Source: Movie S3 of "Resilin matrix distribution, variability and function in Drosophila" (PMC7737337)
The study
Resilin is an elastic extracellular protein matrix in the pliable parts of the insect cuticle, built from Pro-Resilin monomers that are cross-linked through dityrosines. The authors map tagged Pro-Resilin in the body of Drosophila melanogaster and examine flies in which pro-resilin is knocked down by RNA interference or mutated by Crispr/Cas9.

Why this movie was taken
To film the mobility of the wing articulation in a tethered fly. The animal is an adult female in which pro-resilin is knocked down by RNAi (hairpin RNA driven ubiquitously with da-Gal4). She is glued to a metal support; the methods give a needle 127 µm in diameter. Single panel, ordinary colour video through a microscope eyepiece camera; no fluorescent marker, so the colours are those of the fly and the lighting. A companion movie (S2) shows a tethered wild-type female. Frame interval, real duration, fly age and scale bar are not given; many frames in the file are repeats.

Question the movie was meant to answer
What do the wings of a tethered fly with reduced Pro-Resilin do, how are they held, and how do they move over time?

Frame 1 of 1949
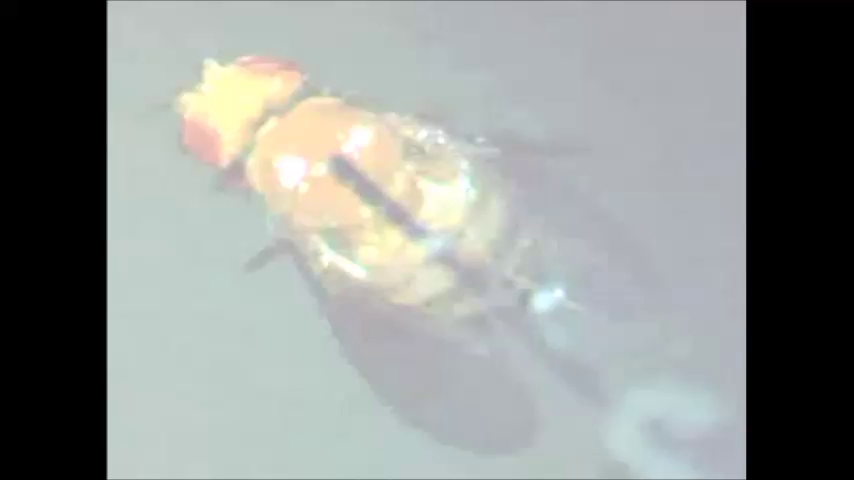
The system is the wing hinge of an adult fly. In *Drosophila*, large indirect flight muscles deform the thorax, and small hard sclerites in the hinge turn that deformation into wing strokes. Small direct muscles set wing posture, opening the wings for flight and folding them over the abdomen at rest. Pliable cuticle joins the sclerites, and in insects resilin lets such cuticle bend, store strain and spring back. This female makes less Pro-Resilin throughout her body, so the film asks whether her hinges still let the wings be held, opened, beaten and refolded. Gluing her to a support removes walking and take-off, leaving wing movement easy to watch, although the tether may itself alter thoracic movement.

At this moment she appears to be at rest. Seen from above, both wings are swept back. The left one is clearest: it diverges modestly from the abdomen, with a sharp front margin and none of the fan-shaped blur of a beating wing. The right wing is faint but seems to lie back on its own side, so the pair looks slightly splayed, not stacked over the abdomen. The blade looks fully expanded and flat. One frame cannot say whether this posture reflects weak hinges, the tether or a pause between movements.

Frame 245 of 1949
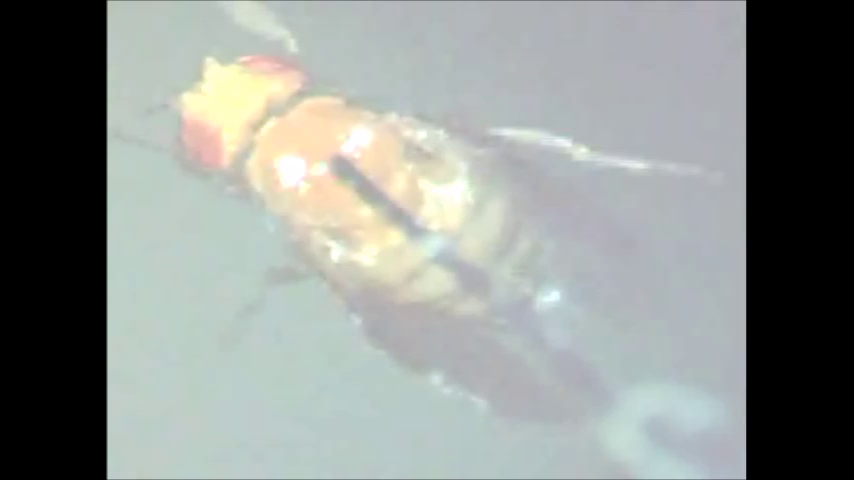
The fly breaks her rest with leg struggling and repeated left-wing openings, but not flight. For over a third of the interval she stays still with both wings swept back. Then her legs reach out and the left wing swings away from the abdomen and returns about five times. In the wider openings its membrane flashes with thin-film iridescence, so the blade pitches as it sweeps; it always stops well short of a right angle to the body. The right blade shifts only slightly outward during one of these openings.

The left hinge therefore still allows repeated opening, twist and return despite the knockdown, so the initial splay was not a fixed limit on that side. The blade stays distinct rather than blurring into a fan, which fits posture changes by the direct steering muscles better than beating by the flight muscles.

Near the end the wing is back beside the abdomen, and a leg, probably the left hind leg, crosses its base and then lies along its front margin. The narrower, ragged outline is probably the leg overlapping or pressing the blade. The right hind leg also crosses the right wing base, so legs may push either wing. The one-sidedness might reflect hinge stiffness, muscle drive or glue.

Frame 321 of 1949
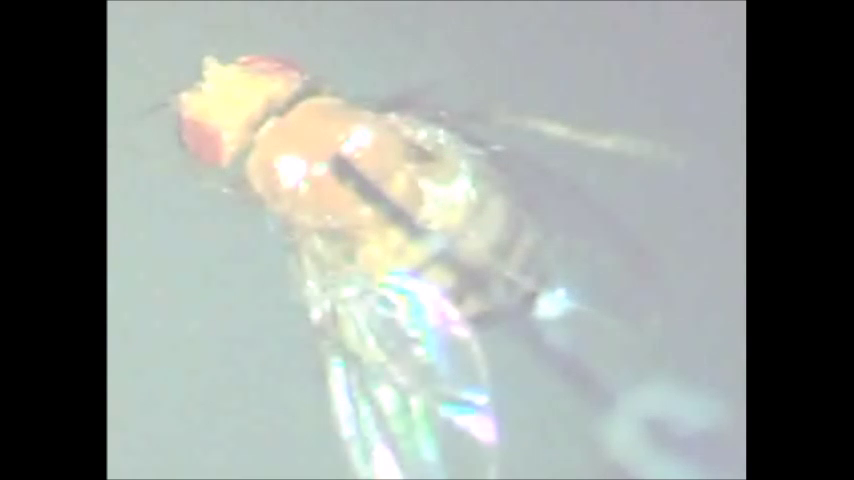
The fly opens and recloses her left wing, then opens it again, so this hinge can cycle repeatedly with reduced Pro-Resilin. The wing swings out to roughly 40 degrees from the body axis, returns in steps to lie along the abdomen, pauses there, and is out again by the end, still far short of a right angle. In both openings the blade also tilts: its membrane mirrors the lamp with thin-film iridescence between the veins, so the hinge permits rotation about the wing's long axis as well as sweep.

The right wing stays swept back as a dim blade along the abdomen. The bright line outside it bends at a joint, changes length and swings, so it is a leg, probably the right hind leg, and not a moving wing edge.

Neither wing shows a sustained stroke fan. Intermittent, unequal steering-muscle activity probably drives these movements, although the legs keep struggling near the hinges and may push the wings. Weak elastic recoil could contribute, but these frames cannot separate it from low flight drive.

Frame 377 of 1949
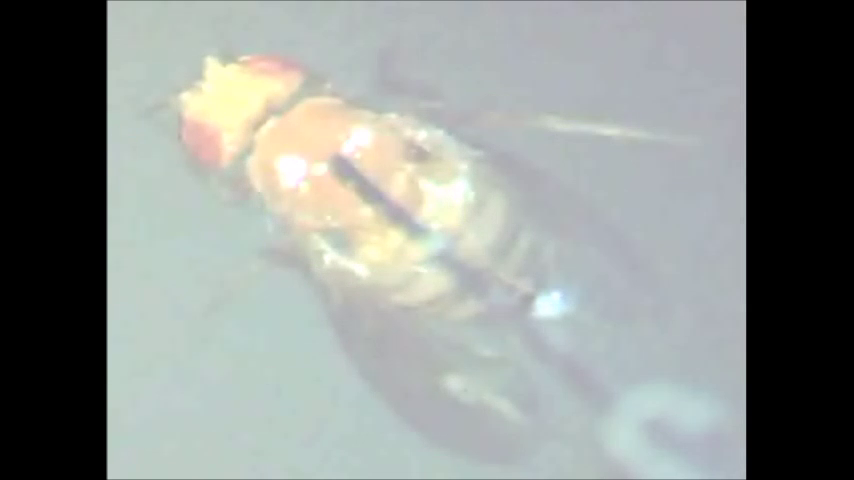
The fly holds her left wing open, re-angles it, then folds it back beside her abdomen, completing another open-close cycle with reduced Pro-Resilin. The wing first draws in slightly and its membrane loses the lamp's glint, then it spreads to about 40-45 degrees with the iridescence back. Comb-like edges on the blade show it shifting within single video frames, so quick movements or tremor interrupt the held posture. Near the end it sweeps in to roughly 10-15 degrees from the body axis. Sweep and twist thus seem to change together at this hinge, probably under steering-muscle control, though the flailing legs could help.

The right wing barely moves: it stays a dim blade along the abdomen while a bright, jointed leg waves outside it.

No full stroke fan appears. Whether refolding is muscle-driven or elastic cannot be told.

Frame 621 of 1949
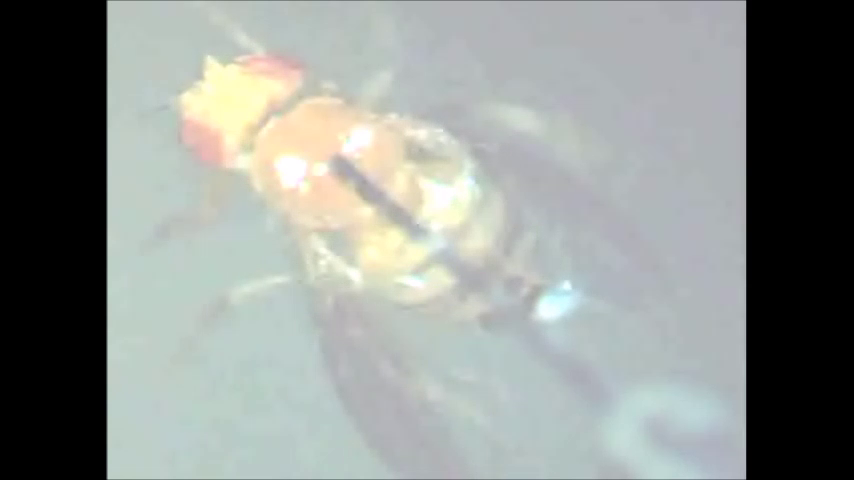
The fly reopens her left wing and this time holds it out for much of the interval, so the reduced-resilin hinge can keep a spread posture as well as pass through one. The wing first rests beside the abdomen, then flicks open twice, half closes, opens again and briefly folds flat before the longest spread. During that spread it stays out at roughly 30-45 degrees from the body axis while its iridescence brightens and fades into streaks along the veins, so pitch can change with little change in sweep. That weakens my earlier idea that the two are tied together. Just before the end it swings out further, to roughly 50 degrees, with its whole membrane mirroring the lamp, then draws in to a darker, partly open posture.

Holding and resetting fit sustained steering-muscle activity, although struggling legs or hinge friction could contribute. On the right, the bright streak is the hind leg, which repeatedly swings in beside the abdomen and over the inner part of the dim wing, as in grooming or struggling. That wing never spreads comparably, and neither shows a flight-stroke fan.

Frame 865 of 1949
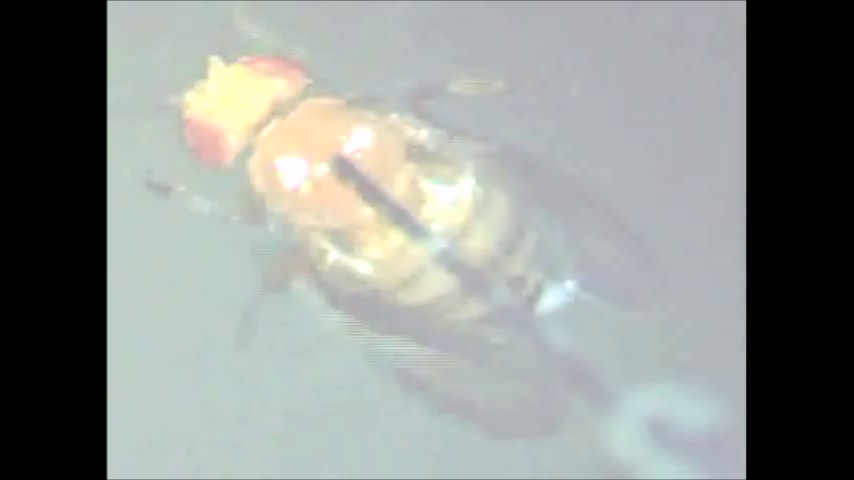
The fly folds her left wing early and then keeps it mostly back while the hind leg on that side sweeps along and across it. This looks like wing grooming or struggling, not a flight attempt. In *Drosophila*, touching a body part evokes cleaning sweeps aimed at it (PMC4136539). The bent limb lies in turn outside the front margin, across the wing base and over the blade, and its comb-like edges show fast strokes.

The leg very probably touches the wing. At one point the blade narrows to a dark strip close against the abdomen, then swings back out flat as the leg appears along its front edge. The hinge therefore yields to a load from outside and lets the wing return, although muscles may share in the movement. Once more the blade blurs slightly outward, but it is back at the next view, so no real spread is held.

The wing otherwise rests about 10-20 degrees off the body axis, without lying over the abdomen. The right hind leg also crosses the right wing base while that wing stays swept back. Neither wing beats.

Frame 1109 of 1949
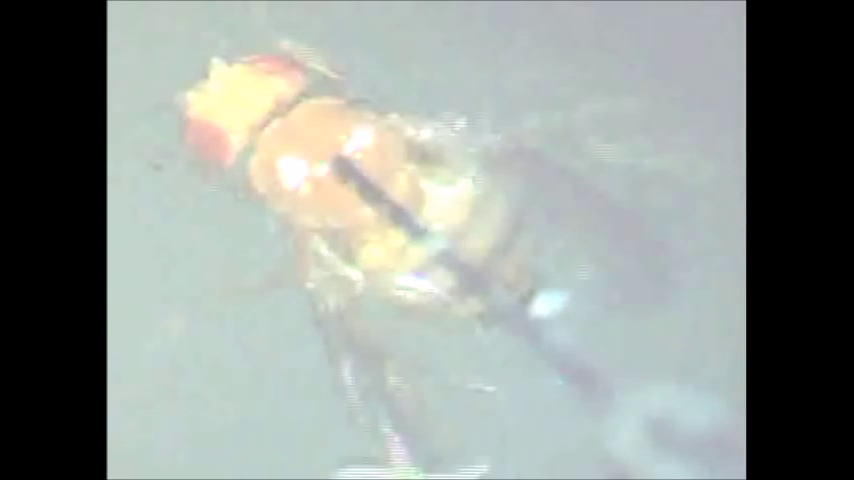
The fly ends her leg sweeps, opens and refolds the left wing, rests, and is then stirred into opening it again by an object brought to her. The first opening reaches roughly 40-45 degrees. As she settles, the right hind leg lies over the right wing, and that blade then stays pitched nearly edge-on against her flank, uncovering the abdominal bands, before springing flat with comb-like edges. The right hinge is thus not locked: it permits a large twist, which the leg probably imposed, since no leg is clear during the hold.

After a long stillness a bright object passes behind both wings, lighting their veins, and then moves in beside the abdomen tip. It next lies against or just over the left wing. Her legs then start moving and the right blade shifts briefly outward. The left wing swings out as the object moves off, and ends about 40 degrees from the body axis. Touch probably triggers the arousal, though the object could also drag the left wing and its light or shadow may contribute. The answer is wing opening and leg movement, with no sustained stroke fan.

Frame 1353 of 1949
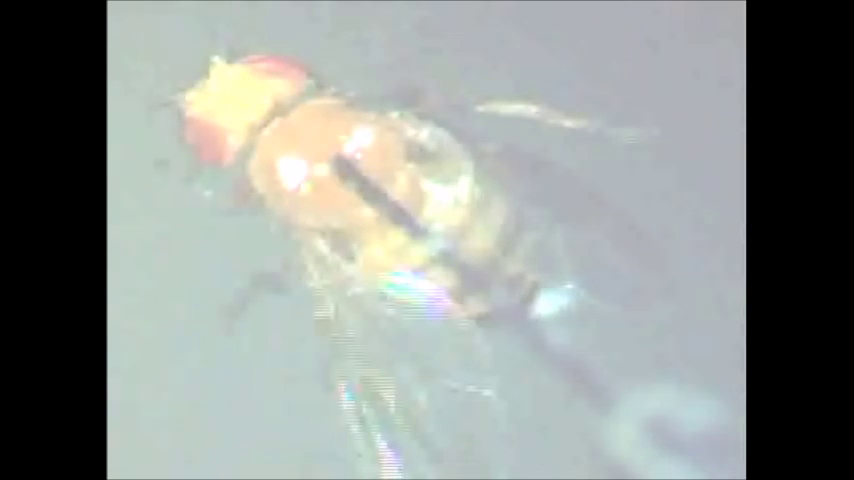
The fly keeps her left wing active, with several wide openings and only short folds, so this hinge shows no obvious loss of range after repeated use despite the reduced Pro-Resilin. After the object has gone she spreads the wing to about 45 degrees and holds it, turning a broad, iridescent membrane toward the lamp. Nothing touches the blade then, so her own muscles, or a hinge that stays where it is put, keep it out. She folds it, and the object returns at the wing tip. The wing reopens and stays out while the object lies across or close to it, then folds soon after the object leaves, with a hind leg briefly at the front margin.

The wing next rests partly open, about 20-25 degrees from the body axis, before spreading widely again more than once without the object. By the end it is out at 35-40 degrees, with comb-like edges and striped glints showing fast motion. Repeated openings without the object favour steering-muscle drive, although hidden legs could help.

The right blade shifts briefly outward at the start, then stays swept back while bent legs reach outside it. Neither wing shows a sustained flight stroke.

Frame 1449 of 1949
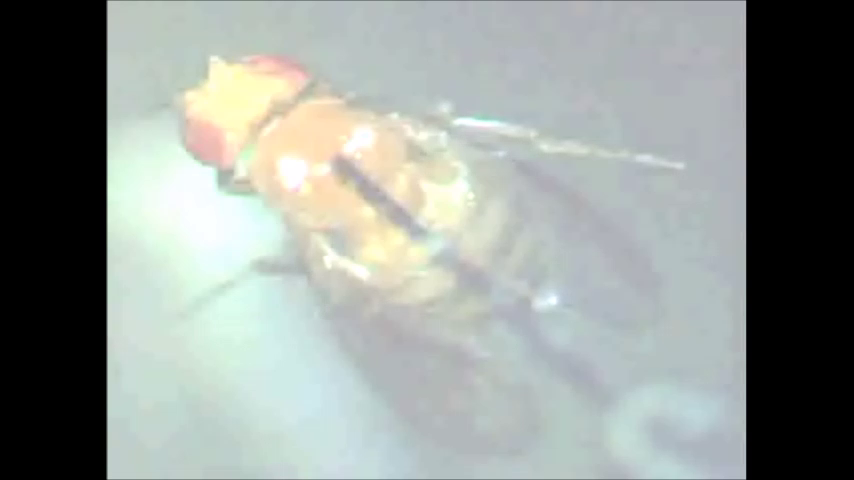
The fly folds her left wing again and then falls quiet, so the reduced-resilin hinge can swing in quickly and rest stably. The blade goes from spread and moving to flat beside the abdomen early in the interval, and stays there with little change. No leg is seen sweeping it inward, which favours the fold being driven by steering muscles, perhaps aided by passive recoil.

Both wings now lie nearly parallel to the body axis, one along each side of the abdomen, without stacking over the midline. A wild-type female on the same kind of needle, in the companion movie, rests with her wings overlapping over the abdomen, so the tether need not prevent it. Wings held down at the sides are the known posture of pro-resilin mutants (PMC9539844). Altered hinge cuticle is therefore a good explanation here, though glue placement may differ between flies.

Struggling also subsides: the left leg stays extended, while the right one swings briefly outward and settles. A blurred shadow and then a bright patch appear on the left side, probably the object brought near her again, but neither wing has visibly responded.

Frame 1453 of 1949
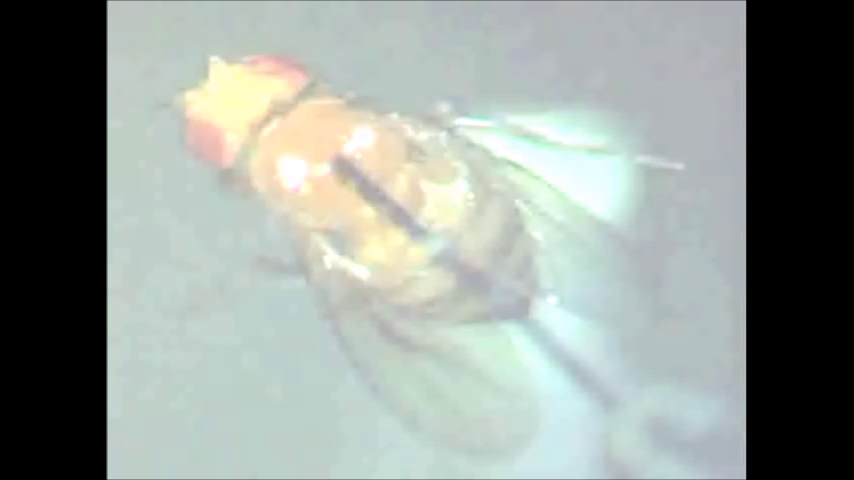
The fly stays quiet with both wings swept back, so the near-folded posture persists as the bright object sweeps past her. The bright patch leaves her left side and now shines beyond the abdomen and through the right wing. Her abdomen and legs block it, so the object passes behind her as seen from above. Neither wing answers with a visible opening or stroke, so light or shadow alone has not yet stirred her.

The backlight shows the posture more clearly. Both blades are flat, expanded and transparent, with veins visible on the left, and they lie roughly parallel to the body axis, one on each side of an exposed abdomen tip. On the right, the jointed limb turns dark against the light while the wing's own margin runs separately inside it, which confirms that it is a leg.

The left leg's outer segments fade with the lost backlight, while its base stays put, so withdrawal cannot be inferred. Stable holding says little about elasticity, because rest does not load the hinge much.

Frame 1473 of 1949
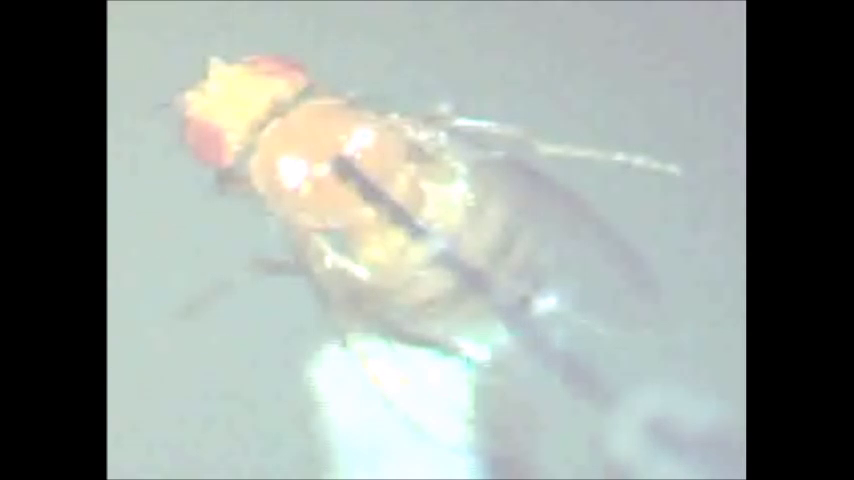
The fly keeps her quiet, swept-back posture even though the bright object passes close beside her and reaches her left wing. Its straight edges and corners suggest something like a strip or flat tip moved by hand. It travels from behind her right wing, past the abdomen tip, to her left wing.

The right wing holds its place. Its front margin looks darker and its trailing edge clearer at the end, but the margin lies where it did before the object came, so the lost backlight explains the change and no pitch or sweep need be assumed.

The object now obscures much of the left blade. A faint curved line inside it is probably the wing's front margin, close to its earlier place, so neither refolding nor contact can be claimed. The left leg reappears still extended, so it had not withdrawn. Neither wing opens or beats, so at this moment the approach alone does not trigger flight; the stimulus may be too weak, flight drive low, or the hinges limiting.

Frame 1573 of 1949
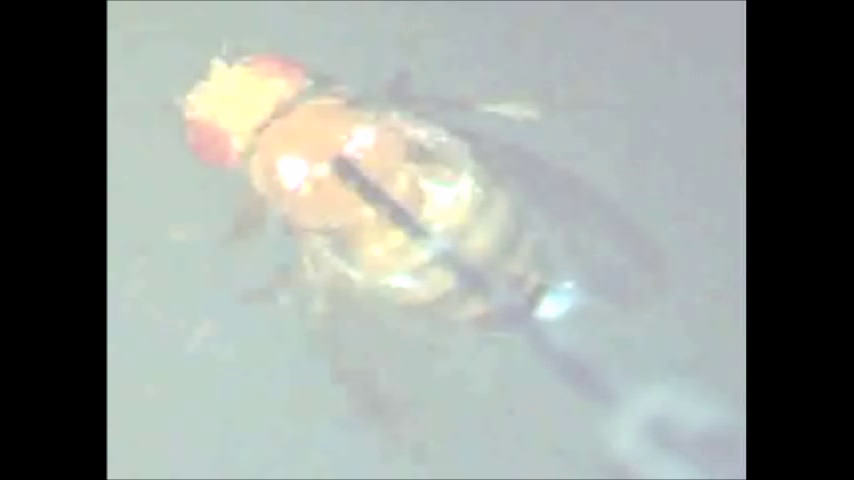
The fly leaves her quiet posture and throws her left wing open wider than at any point so far, so the reduced-resilin hinge allows much more travel than she had used. The object first moves off, then comes back over the left wing up to the edge of the abdomen. As it is drawn away again the blade begins to spread. The wing reaches roughly 55-60 degrees from the body axis once the object has gone, then comes close to a right angle with its membrane strongly iridescent. Contact may have triggered the opening, but the later spread continues without the object, favouring muscle drive.

At its widest the blade has comb-like edges, looks shortened and in one view has a second outline, so it moves fast and may flick or beat once or twice. By the end only a faint blade-like shadow remains, at roughly 35-40 degrees, and no clear stroke fan is resolved.

Her legs also resume moving. The right wing stays swept back, so the response is one-sided; unequal muscle drive, hinge properties or glue could each explain this.

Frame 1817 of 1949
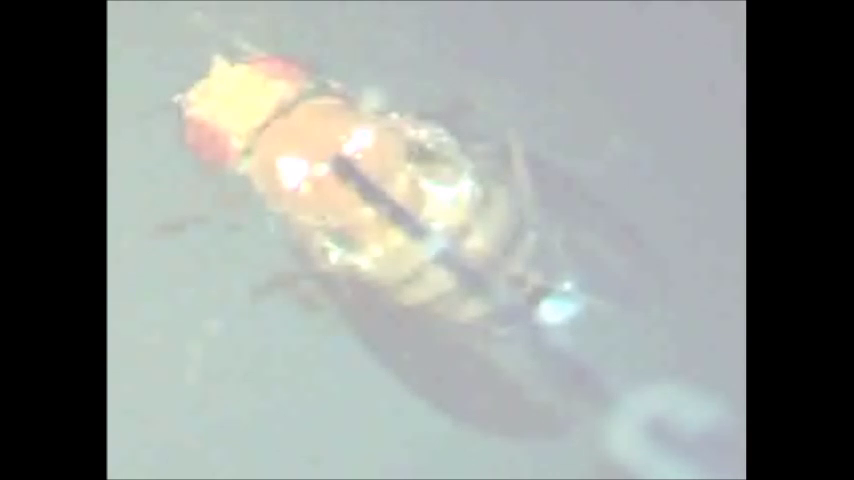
The fly folds her left wing, but reopens it more than once before it finally stays back. So the reduced-resilin hinge returns from its widest opening without staying stuck out, and can open again at once. After the first fold the blade spreads twice more to about 40-50 degrees from the body axis, with smeared iridescence, and then makes smaller movements. It settles flat and nearly parallel to the body, again not stacked over the midline. Steering muscles could drive these folds, with or without elastic recoil.

As the left wing settles, the right hind leg sweeps across the right wing base and that wing's outline fades, so a push by the leg is more likely than a wing twitch.

A quiet spell follows, with legs stretched out on both sides and both wings still. The left hind leg then starts stroking along the front margin, over the blade and across its base, and finally the right hind leg crosses the right wing base, as in grooming. The left wing holds nearly the same place through these strokes, so light leg contact need not displace it much. No sustained flight beat follows the wide opening.

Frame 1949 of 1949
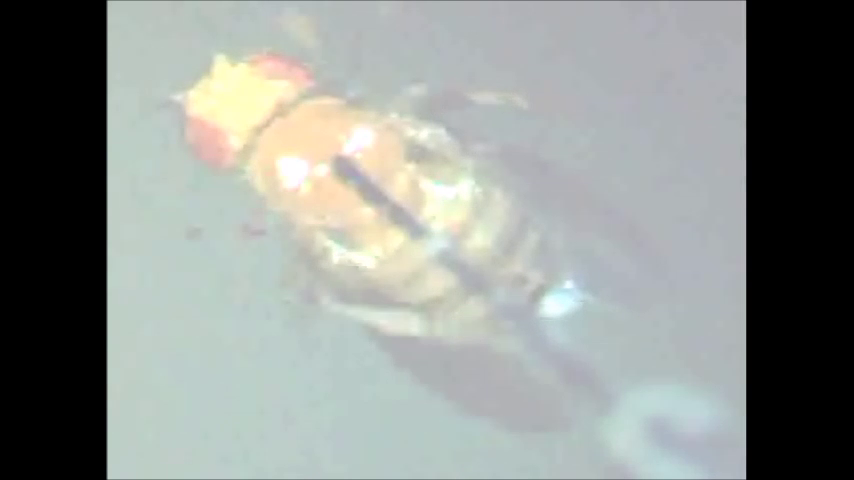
The fly ends the film with her wings swept back and her hind legs active, probably grooming or struggling rather than attempting flight. Both hind legs first work along or over the wings. The left one then runs along the front margin for a long time, sweeps inward with comb-like edges showing speed, withdraws, sweeps again and finishes across the wing base beside the abdomen.

As this last sweep crosses it, the left blade's front margin shifts slightly toward the body and its outline narrows. Contact is therefore likely, and the compliant hinge probably yields a little to the leg. The right wing changes little.

Across the movie, this female's hinges allow opening, twisting and refolding, with much larger excursions on the left, but no sustained flight stroke or full stacking over the abdomen is seen. A wild-type female on the same kind of tether, in the companion movie, beats both wings into a blurred fan and rests with them overlapped. The tether as such therefore does not explain the difference, which fits impaired hinges. Low flight drive, glue placement or variation between single flies remains possible.

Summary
The wing hinge links small sclerites through pliable cuticle. Steering muscles normally open, twist and fold the wing, while flight muscles power beating by deforming the thorax. In this knockdown female the wings begin swept back and slightly splayed (frame 1). From about frame 109 to 621 her left wing repeatedly opens, up to roughly 50 degrees from the body axis, pitches and refolds. It then stays mostly back while a hind leg strokes it, at one point twisting it to a narrow strip (621-925). After one more opening she rests, with the right wing held edge-on for a while (969-985). A bright, probably hand-moved object is brought to her three times (1049-1109, 1169-1221, 1433-1525). The left wing opens during or just after each visit, and opens widely at other times too. The last opening is widest, close to a right angle (1553-1561), with possible brief fast motion. The wing folds, reopens twice and settles by 1649. Hind legs stroke the wings until the end. Steering muscles probably drive most openings, though legs, the object or recoil may contribute.

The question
The movie answers in large part. At rest the wings lie swept back, one along each side of the abdomen, not stacked over it (1, 997-1045, 1401-1473, 1681-1753). The left wing opens, twists and refolds intermittently; the right only shifts slightly outward or is pitched, partly by the leg. No sustained flight stroke is seen, although short beats could be missed. The companion wild-type female, on the same kind of dorsal needle, begins by beating both wings into a blurred fan and later rests with them overlapped. So the tether alone does not explain either difference, and held-down wings and poor flight match pro-resilin mutants (PMC9539844). One animal of each kind cannot exclude glue placement or low flight drive, and whether the wild type was prodded is unknown.

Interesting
1. The left wing moves far more than the right. The tethered wild type also stretches out her left wing while the right stays back, so this asymmetry need not come from the knockdown; lighting, glue or one-sided drive may cause it. The asymmetry is clear, its cause is not. Test: film many knockdown and control flies with varied glue placement, and compare passive hinge stiffness and residual resilin on both sides.

2. The left wing opens nearly to a right angle, after an object has touched or almost touched it, without sustained beating. The knockdown may spare posture control while impairing power transmission or recoil, or flight may simply not have started. The wide opening is fairly certain, the explanation speculative. Test: give a standard air puff, recording flight-muscle activity with high-speed video of both wings.

3. The hinges yield in twist: the left blade narrows and recovers under a leg (689-701), the right stays edge-on and springs flat (969-997), and the left blade's pitch changes at nearly constant sweep (497-605). Wild-type wings also tilt strongly during leg activity, so yielding alone is no defect; the speed of return might be. Confidence is moderate for twist and low for any link to resilin. Test: track the wing in three dimensions and push it with a calibrated probe in knockdown and control flies.

